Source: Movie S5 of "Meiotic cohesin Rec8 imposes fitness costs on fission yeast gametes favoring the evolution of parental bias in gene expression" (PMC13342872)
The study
The authors mate Schizosaccharomyces pombe cells of the two types, P (h+) and M (h-), which look alike, and ask what each partner contributes to the zygote and what this means for gametes and offspring. Rec8 is a cohesin subunit used in meiosis.

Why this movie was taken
To follow Rec8 made from one or both parental gene copies, together with a DNA replication marker. Rows, top to bottom: both parents carry rec8-sfGFP; only P carries it (M is rec8Δ); only M carries it (P is rec8Δ). Columns: brightfield; Rec8-sfGFP (green); mTagBFP2 (shown cyan), driven by the M-specific mam1 promoter, used to identify mating type and time of cell fusion; mCherry-Pcn1 (magenta), a replication fork protein that forms nuclear foci during DNA replication and is uniform in the nucleus otherwise. Yellow dashed outlines mark the pair of interest; arrowheads were added by the authors. Clock 00:00 to 19:50 hr:min from movie start; interval not stated (about 10 min from the frame count). Scale bar 2 µm.

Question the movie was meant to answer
How much Rec8-sfGFP signal is present when premeiotic DNA replication begins, and does it depend on which parent carries the tagged gene?

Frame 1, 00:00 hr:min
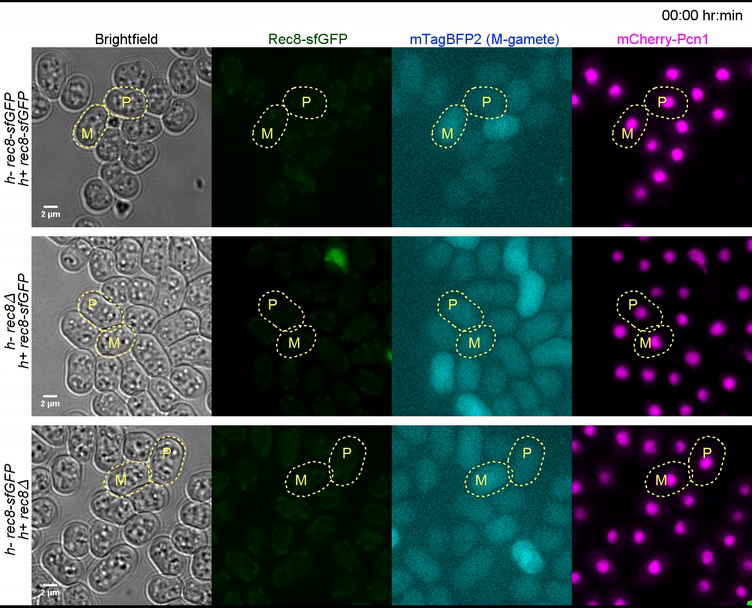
Each outlined pair is two haploid fission yeast cells of opposite mating type, most likely starved of nitrogen, which normally arrests cells in G1 and lets them mate. From other work, P and M cells exchange pheromones, grow toward each other, dissolve the wall between them and fuse. Replication begins about 35 min after fusion, before the parental nuclei have merged (PMC7815208, PMC8061692). Rec8 cohesin has to be in place around that S phase to hold sister chromatids together, build the chromosome axes used in recombination, and keep sister kinetochores facing the same pole. A gamete could therefore make Rec8 before fusion, or leave it to the zygote. Tagging both parental copies, or one with the other deleted, tests which parent supplies it and when.

At the start, all three pairs are unfused: the partners are short and rounded, touch but have separate outlines, and each holds one nucleus. mCherry-Pcn1 fills these nuclei evenly, so no replication foci are evident. Rec8-sfGFP is near background in all six cells, with no nuclear signal, so any Rec8 at this point is below detection. The mam1 reporter is modest in the M cells of the top and bottom pairs and barely above P in the middle one, while some neighbours express it strongly, so the M programme is probably still ramping up.

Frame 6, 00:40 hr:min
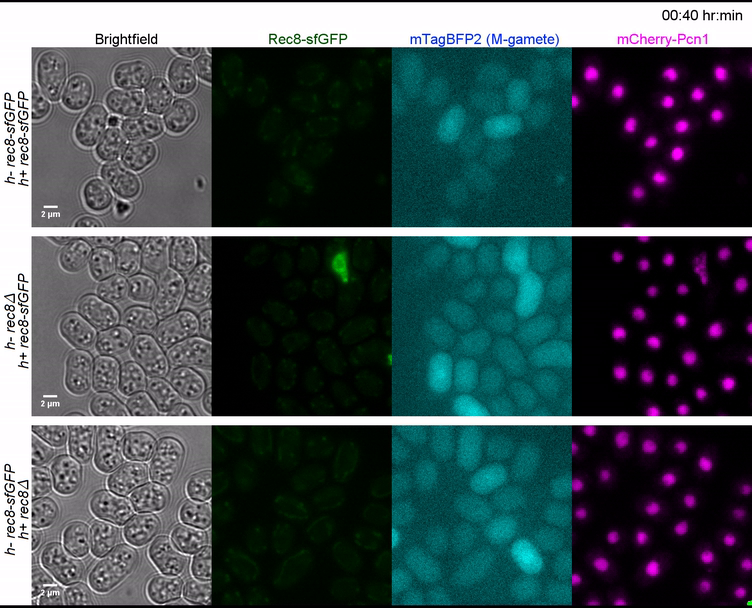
The M gametes are probably still building up their mating programme: the mam1 reporter is somewhat stronger in the M cells of the top and bottom pairs and has risen in a neighbour in each of those rows, while the middle M cell stays weak. All three pairs still have separate outlines and two nuclei with even mCherry-Pcn1, so they have neither fused nor begun replication. Rec8-sfGFP remains near background in all six cells.

A more advanced neighbour in the middle row shows what comes later. It is already a zygote, because mTagBFP2 fills both halves of its bent outline. Its Rec8-rich nucleus stretches into a streak around 00:20, then compacts again, as expected for horsetail movement, in which dynein in other studies pulls the nucleus back and forth by its telomere cluster. Its mCherry-Pcn1 is uneven from the first frame and clearly speckled at 00:30 and 00:40, suggesting premeiotic replication under way while the nucleus is already moving. If so, it holds abundant Rec8 during S phase. It also shows the tag is readily detectable, so the pairs' darkness means little Rec8.

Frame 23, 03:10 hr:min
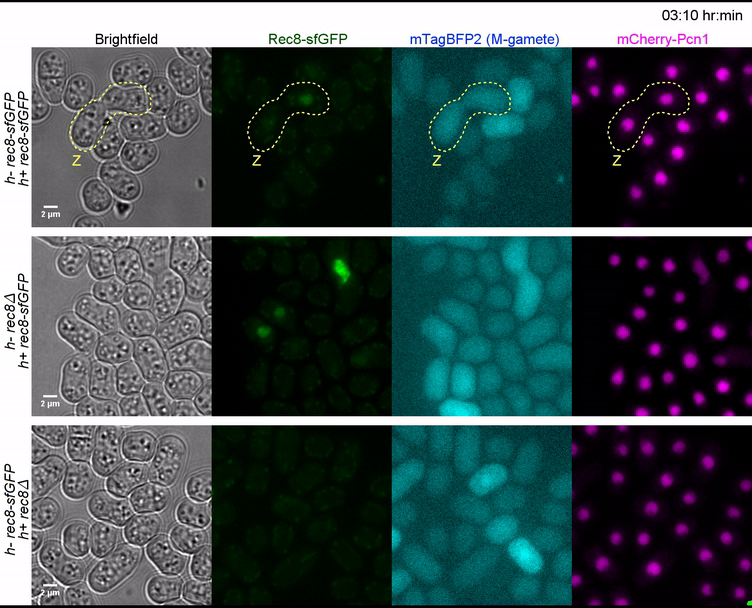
Two of the three pairs have now fused, and in both Rec8 appeared in the P nucleus before the cytoplasms mixed. In the middle pair a nuclear signal rises in P from about 02:40, while mTagBFP2 is confined to M until 02:50 and reaches both cells at 03:00. In the top pair P lights up over 02:40–03:00, and the reporter fills both cells only at 03:10.

The top row is the telling one, because both parents carry tagged rec8 yet P labels 20–30 min before visible mixing. The P gamete therefore makes Rec8 before fusion and imports it; a pore too small to show mixing is the remaining alternative. The top M nucleus is only just above background at 03:00–03:10, so M's own output starts later or is weaker. A neighbour beside the middle pair shows the same order, with Rec8 in one nucleus from about 02:20 and the reporter entering that cell at 03:00.

Both zygotes still have two separate nuclei with even mCherry-Pcn1, so Rec8 precedes replication. The bottom pair remains unfused and dark. The older middle-row zygote keeps changing nuclear shape, supporting horsetail movement, and its Pcn1 speckles have gone, suggesting replication ended.

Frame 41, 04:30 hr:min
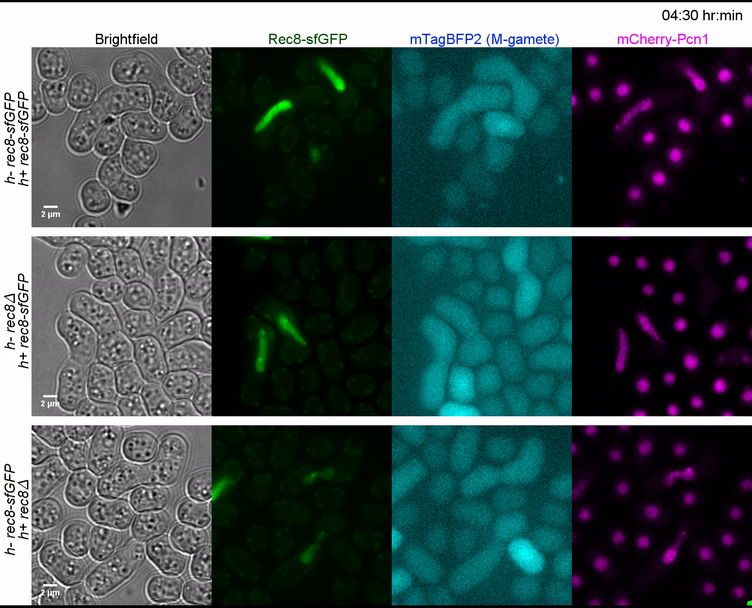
All three zygotes have now begun premeiotic replication, each about 30 min after fusion, but with unequal Rec8. mCherry-Pcn1 breaks into foci at 03:30 in the middle pair, 03:40 in the top and 04:20 in the bottom, which fused by 03:50. Other work gives 35 ± 7 min (PMC7815208). S phase starts while the nuclei are still joining: at the first foci they are two distinct bodies linked by a thin bridge, which in the top zygote formed one frame earlier.

At that moment Rec8 is clear in both nuclei of the top and middle pairs. The middle M nucleus has no rec8 gene, so it must import protein made from the P copy. The M-only zygote has roughly 40% of the P-only signal and under a fifth of the two-copy signal, nearly all in its M nucleus. That nucleus first lights up at 03:40, one frame before mTagBFP2 mixes, so the M gamete also switches on rec8 near fusion, but later and more weakly than P. Similar fusion-to-replication timing suggests that S-phase entry does not wait for Rec8.

Rec8 then rises strongly in the top zygote, probably through continued synthesis. By 04:30 all three nuclei are elongated with uneven Pcn1, so horsetail-like movement apparently overlaps replication.

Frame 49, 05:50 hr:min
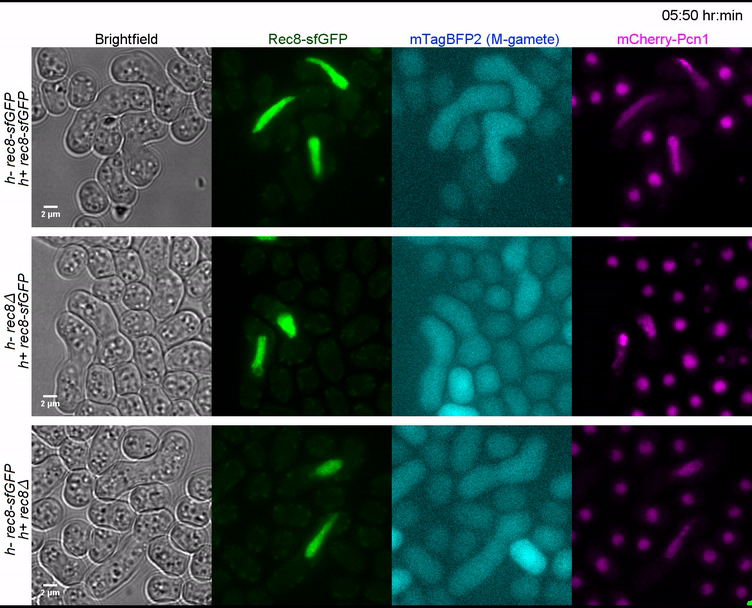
The zygote carrying only the M copy of rec8 is now catching up, but late. Its Rec8 is clearly nuclear by 04:40, doubles from 04:30 to 05:00 and doubles again by 05:50, about eight times its level when replication began. Most of this Rec8 is therefore added after S phase has started. Its mCherry-Pcn1 is still grainy at 05:50, so the end of replication cannot be placed here; in other work Pcn1 foci last about 50 min from nuclear joining (PMC8061692). The M allele is usable after fusion; what it lacked was early output. Cohesion is established during replication in other work, so late Rec8 may hold sisters less well, though this movie cannot test that.

A neighbouring top-row pair repeats the P-first pattern: Rec8 is faint in the P nucleus at 04:30, while mTagBFP2 is still much stronger in M. By 05:00 the reporter is nearly even and the nuclei meet; the joined nucleus then brightens with Rec8.

Older zygote nuclei keep stretching, bending and compacting, supporting continued horsetail movement. Pcn1 has smoothed in the top zygote but remains uneven in the middle one, where the end of replication is less certain.

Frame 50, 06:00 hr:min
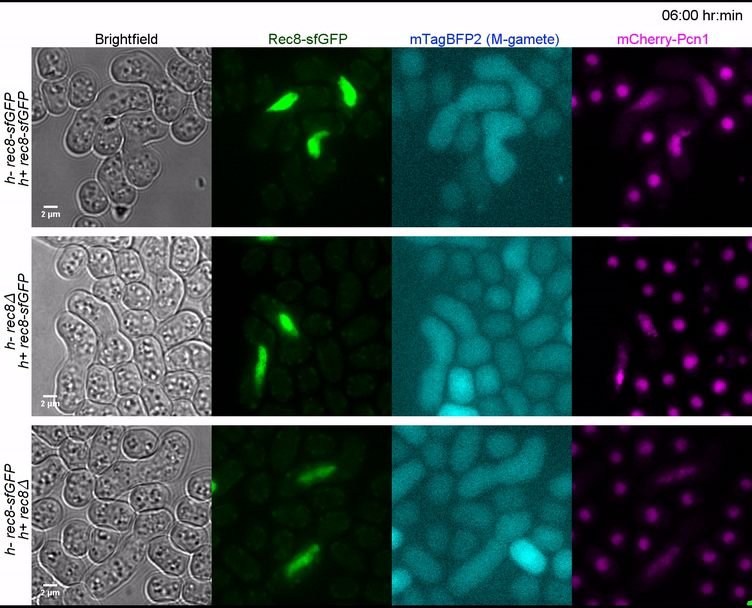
Horsetail-like movement continues in the fused cells of all three rows, so the nuclei are being pulled within the zygotes whether their Rec8 came early or late. Over 10 min, the long, thin nucleus in one top-row zygote shortens into a tapered wedge, the straight nucleus in its later-fusing neighbour bends into a hook, and a bottom-row nucleus lengthens. In other studies, dynein pulling on astral microtubules drags the spindle pole body and clustered telomeres, helping homologous chromosomes align.

Replication is not synchronous among zygotes. In the later-fusing top neighbour, mCherry-Pcn1 is clumped, so it is probably still in S phase with abundant Rec8 already present. A middle-row nucleus keeps a bright Pcn1 patch that shifts from one end to the other, possibly late-replicating DNA carried along as the nucleus turns. An upper bottom-row zygote is also grainy, although its stretched shape makes foci hard to judge. Rec8 shows no clear further rise, and bottom-row nuclei stay dimmer than those in the top row.

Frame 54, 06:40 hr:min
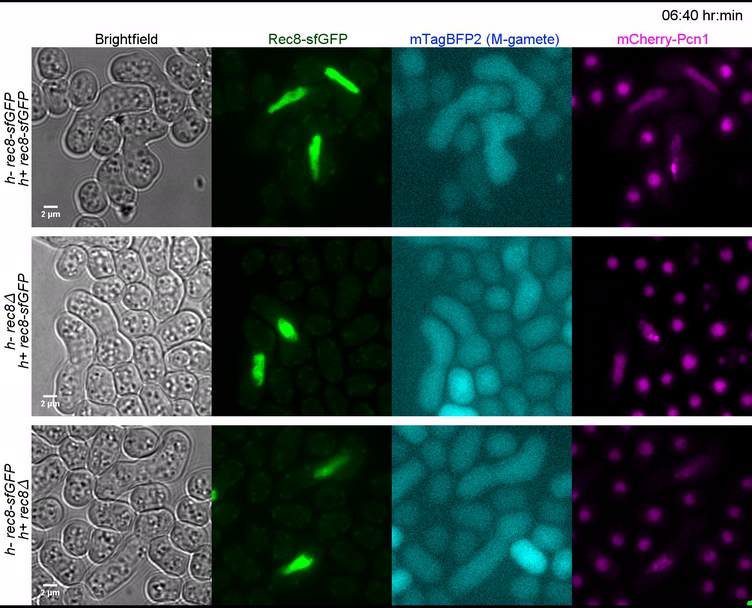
Replication appears to be finishing at different times while horsetail-like movement continues in all three rows. In the later-fusing top neighbour, mCherry-Pcn1 goes from clumps to a mostly even nucleus with one bright focus, at the nuclear edge at 06:30 and at one tip by 06:40. This is probably late S phase, with the last forks gathered in one region. The rDNA is a plausible candidate, since other work finds late Pcn1 foci in the nucleolus, but it is unmarked here. In the middle row, the nucleus with the bright patch has become nearly even, so its replication has probably ended, while its neighbour still has small bright spots at one end.

Rec8 stays on in every fused nucleus as it stretches, curves and compacts between frames, and looks streaky in the top row, possibly from chromosomes drawn out by pulling. The lower bottom-row nucleus brightens as it compacts, so concentration of existing Rec8 could explain this without new synthesis.

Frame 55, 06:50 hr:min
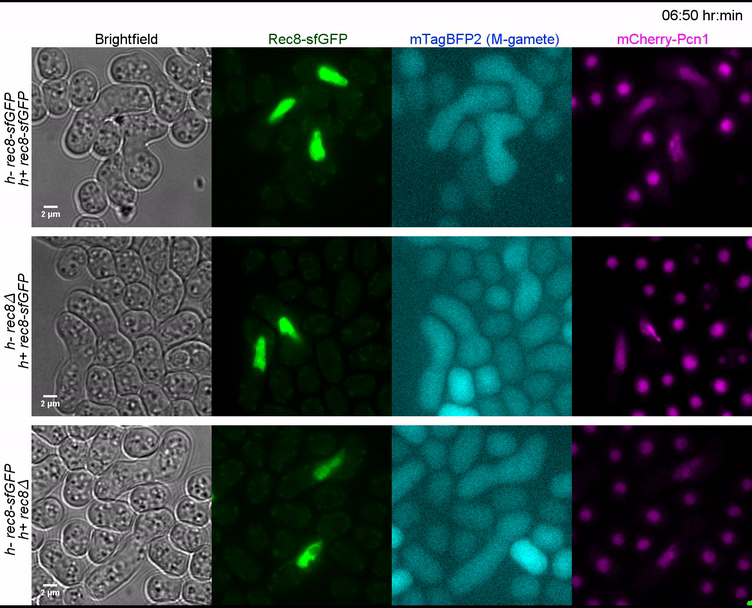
The zygotes remain in horsetail-like movement while the last replication probably winds down. Over 10 min the long, thin top-row nucleus shortens into a wedge, and the later-fusing neighbour's becomes narrow at one end and broad at the other, the shape expected if it is pulled from one point. That neighbour has lost its bright tip focus of mCherry-Pcn1, but its nucleus is mottled, so I cannot say S phase is over.

In the middle row, one nucleus draws out a thin tail where Pcn1 is bright but Rec8 is weaker than in the nuclear body. This is probably late-replicating DNA with little Rec8, perhaps rDNA, although stretching alone could thin the Rec8 signal. Its neighbour stays long and nearly even in Pcn1.

The lower bottom-row nucleus is now irregular, with a dim gap in its Rec8, perhaps the nucleolus or a space between chromosome bundles. No zygote shows a clear further change in Rec8 amount.

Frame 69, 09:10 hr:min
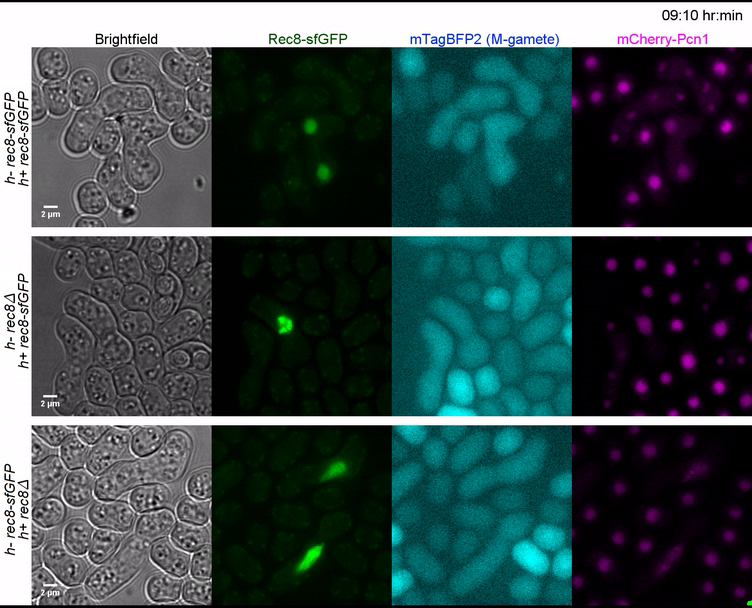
The zygotes are leaving horsetail movement and entering the meiotic divisions, but not in step. The marked top zygote goes through anaphase I at 07:30, its Rec8 splitting into two masses that are at opposite ends and almost dark by 07:40; its neighbour splits at 07:50 with a thin thread between the halves, and is dim by 08:00. The later-fusing zygote condenses into lumpy Rec8 by 08:50, probably bivalents, and divides at 09:10. In other work, separase cleaves arm Rec8 while Sgo1-PP2A protects it at centromeres. The sharp dimming as nuclei part fits cleavage, though centromeric dots are not resolved.

After about 40 min as two nuclei, the marked top zygote spills its mCherry-Pcn1 into the cytoplasm at 08:20–08:30 and regains it in four small nuclei by 08:50; its neighbour follows. This fits the brief loss of the nuclear barrier known in anaphase II (PMC4735346).

In the middle row, the neighbour divides at 08:00 and has four nuclei by 09:10, while the marked zygote now has separate Rec8 clumps, probably bivalents before anaphase.

Both bottom-row nuclei remain bright and elongated. The M-only pair, over 5 h after fusion, lags the marked top zygote's roughly 4.3 h, perhaps because Rec8 came late, but this is one pair.

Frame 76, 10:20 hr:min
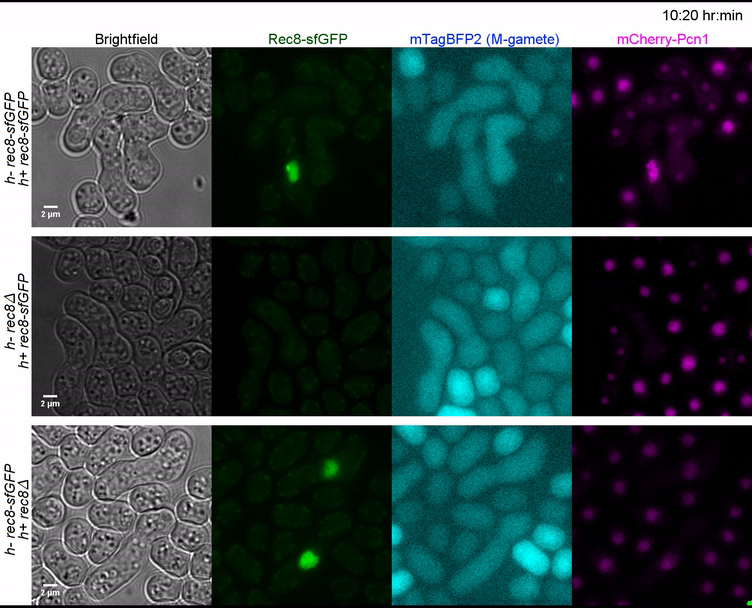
The early-supply pattern now repeats in a third top-row zygote, while older zygotes divide. Rec8 appears in one nucleus at 09:20, in the partner lacking strong mTagBFP2, so presumably P, and brightens by 09:30 before the reporter spreads at 09:40. By 09:50 the second nucleus is faintly labelled; the nuclei meet at 10:10 and form one Rec8-rich body by 10:20, where clumped mCherry-Pcn1 suggests S phase.

The marked middle-row zygote goes through anaphase I: its bivalent-like clumps draw out into a smooth bar at 09:20, and by 09:30 Rec8 is almost gone and two Pcn1-labelled nuclei lie far apart. At 10:20 Pcn1 has spread through the cytoplasm, as in the top row just before four nuclei appeared, so it is probably in meiosis II. The later-fusing top zygote has also lost its Rec8 by 09:20.

Both bottom-row nuclei shorten into compact Rec8 masses, the upper first, suggesting that horsetail movement is ending before division. Their Rec8 is also falling, to less than half its 07:40 level in the marked zygote. The middle zygote fused by 03:00, so it also took over 6 h to lose Rec8, weakening my suggestion that late Rec8 explains the M-only delay.

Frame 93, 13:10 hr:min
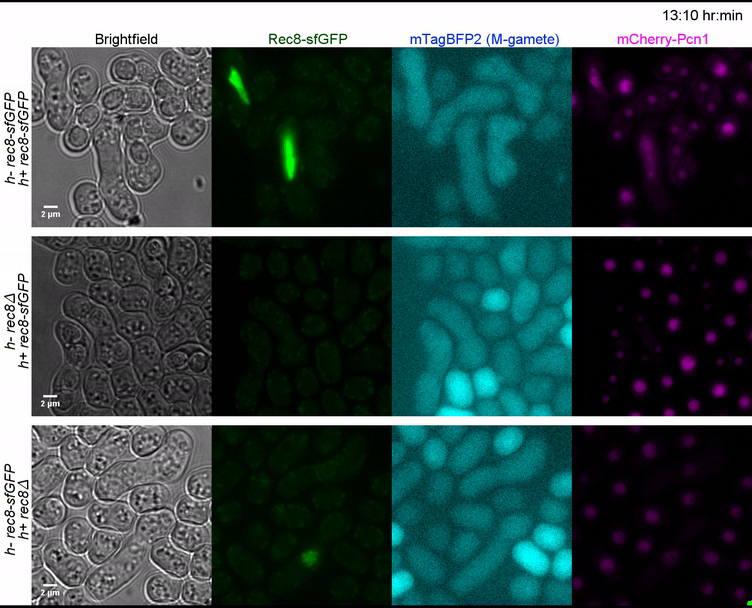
The P-first pattern appears again in a fourth top-row pair. Rec8 is faint in the P nucleus at 11:20, while mTagBFP2 stays concentrated in the M partner until 11:30. By 11:50 the reporter has mixed and both nuclei are labelled, P more strongly; they meet by 12:10 and form one elongated body by 13:10. The third top-row zygote has moved from clumped mCherry-Pcn1 into horsetail-like movement, its brighter Rec8 stretching and compacting repeatedly.

The M-only zygotes lose Rec8 in two steps. Both compact masses fade slowly for hours, perhaps through slow loss or bleaching; then the marked zygote loses the rest abruptly at 12:30–12:50, as expected for separase cleavage. No bar or separating nuclei appear. Instead Pcn1 leaves the nucleus at 12:40 and returns by 13:00–13:10 to a single nucleus in the same place, so its DNA apparently did not divide in two, unless small nuclei are undetected. The lower mass is weaker but still present at 13:10, and kept a bright Pcn1 spot through 12:50, perhaps unfinished replication or repair.

The marked middle-row zygote has four small nuclei by 11:00, and rounded bodies appear inside older top- and middle-row zygotes, suggesting that meiotic products are being packaged into spores.

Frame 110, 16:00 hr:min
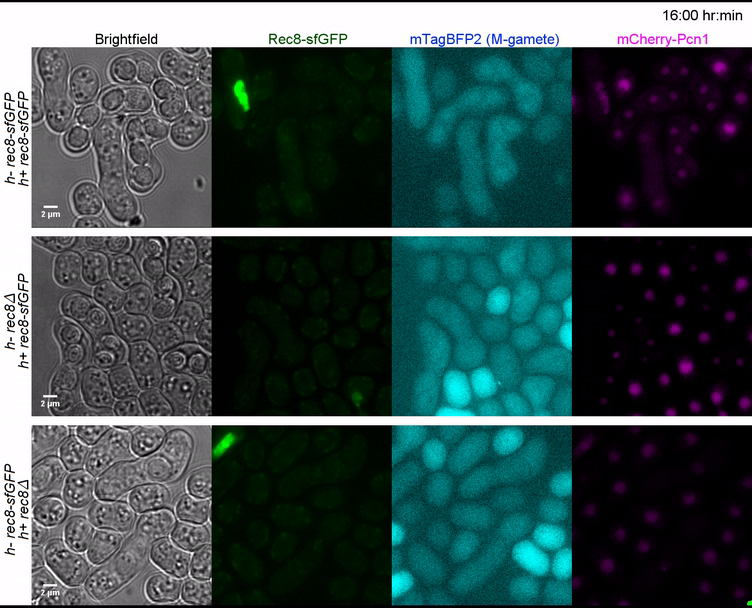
The third top-row zygote goes through meiosis I, while older zygotes turn their meiotic products into spores. Its nucleus is still long with bright Rec8 at 14:30 and packs into one small mass by 15:00; at 15:10 only a haze is left, and by 15:30–16:00 two mCherry-Pcn1 nuclei lie at opposite ends. This sharp loss fits separase cleavage at anaphase I. Unusually, Pcn1 left the nucleus at 14:50, while Rec8 was still compact, so the nuclear barrier may have failed early. The fourth zygote keeps stretching, bending and compacting its nucleus, so it is still in horsetail-like movement.

In the M-only row, the lower zygote loses its last Rec8 and its nuclear Pcn1 together at 13:30, then regains a single Pcn1 nucleus by 14:30, like its marked neighbour. By 16:00 faint round outlines surround the one nucleus in each, so spore walls are probably starting. A different zygote there gains Rec8 from a trace at 13:40 to a bright, elongated nucleus by 16:00, showing again that the M allele can eventually give abundant protein; its fusion time is unclear.

A middle-row cell gains weak Rec8 from about 14:00, before mTagBFP2 rises in it at 14:50, again P-first. The middle row is a held image after 15:10. Round, walled spores are now clear in older top- and middle-row zygotes.

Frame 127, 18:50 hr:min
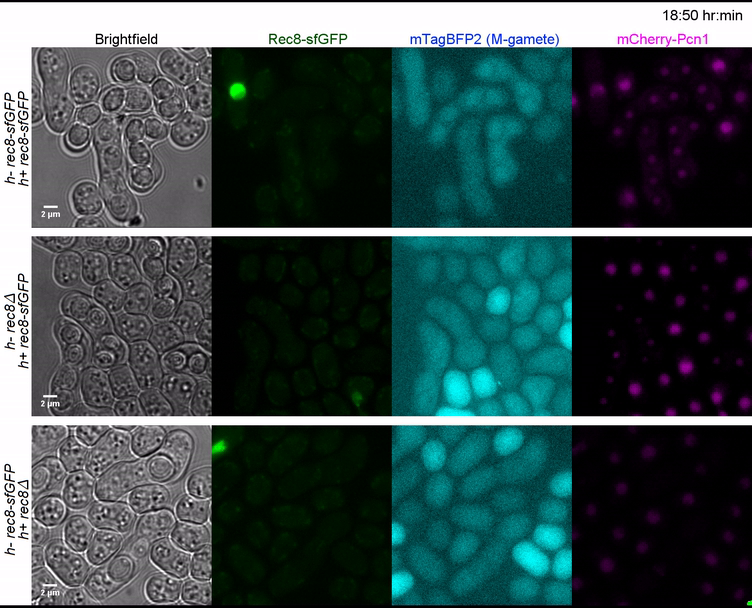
The fourth top-row zygote ends its horsetail-like movement, and the M-only zygotes complete walled spores. The top-row nucleus still stretches and compacts through 17:50, then stays a compact, rounded mass through 18:50. Its Rec8 is still bright, so cleavage has not started and it is probably preparing for meiosis I. The third zygote passes through meiosis II: its two nuclei give way to mCherry-Pcn1 spread through the cell at 16:10–16:30, then four small nuclei by 17:00, with rounded bodies around them by 18:50, so its chromosomes did separate and spores are forming.

Both older M-only zygotes now hold one clear, walled spore-like body each, whose outline sharpens from 17:00, and the only Pcn1 nucleus I can see in each cell lies within it. Sporulation therefore went ahead without a visible division into four nuclei. One spore may have enclosed most of the DNA, though nuclei that are very small, dim or out of focus could be missed. The younger M-only nucleus keeps bending and lengthening, still in horsetail-like movement.

The middle row is a held frame, so its apparent stillness says nothing about those cells.

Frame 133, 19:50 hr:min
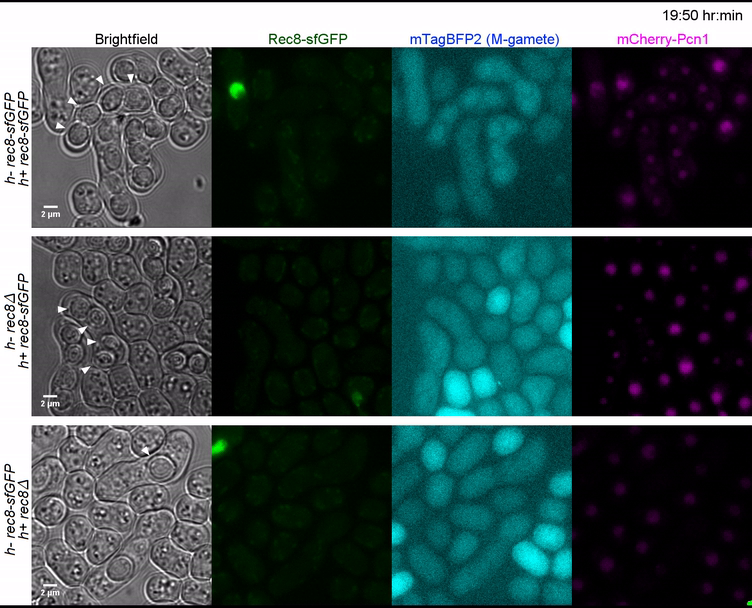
The marked zygotes have reached different endpoints. With rec8 from both parents or from P alone, each bent zygote holds four arrowed spores and four small mCherry-Pcn1 nuclei, as expected when two meiotic divisions give four packaged nuclei; the middle row's held image already showed this at 15:10. The M-only zygote has one arrowed spore, about 4 µm across and larger than most in the other rows, with the cell's only visible nucleus inside, and its lower neighbour also shows a single large body. Sporulation therefore occurred, but probably abnormally. Too little Rec8 when replication began may have left cohesion weak and chromosomes missegregated, so that one spore enclosed most of the DNA. Hidden spores or small chromatin fragments remain possible, because neither DNA nor ploidy is measured.

The younger M-only nucleus keeps lengthening and compacting, so horsetail-like movement continues. The fourth top-row nucleus stays compact, notched and Rec8-rich, with no sign of cleavage.

Overall, early Rec8 depends mainly on the P gamete's copy. M's copy also turns on around fusion, but weakly, and delivers most of its protein after replication has begun.

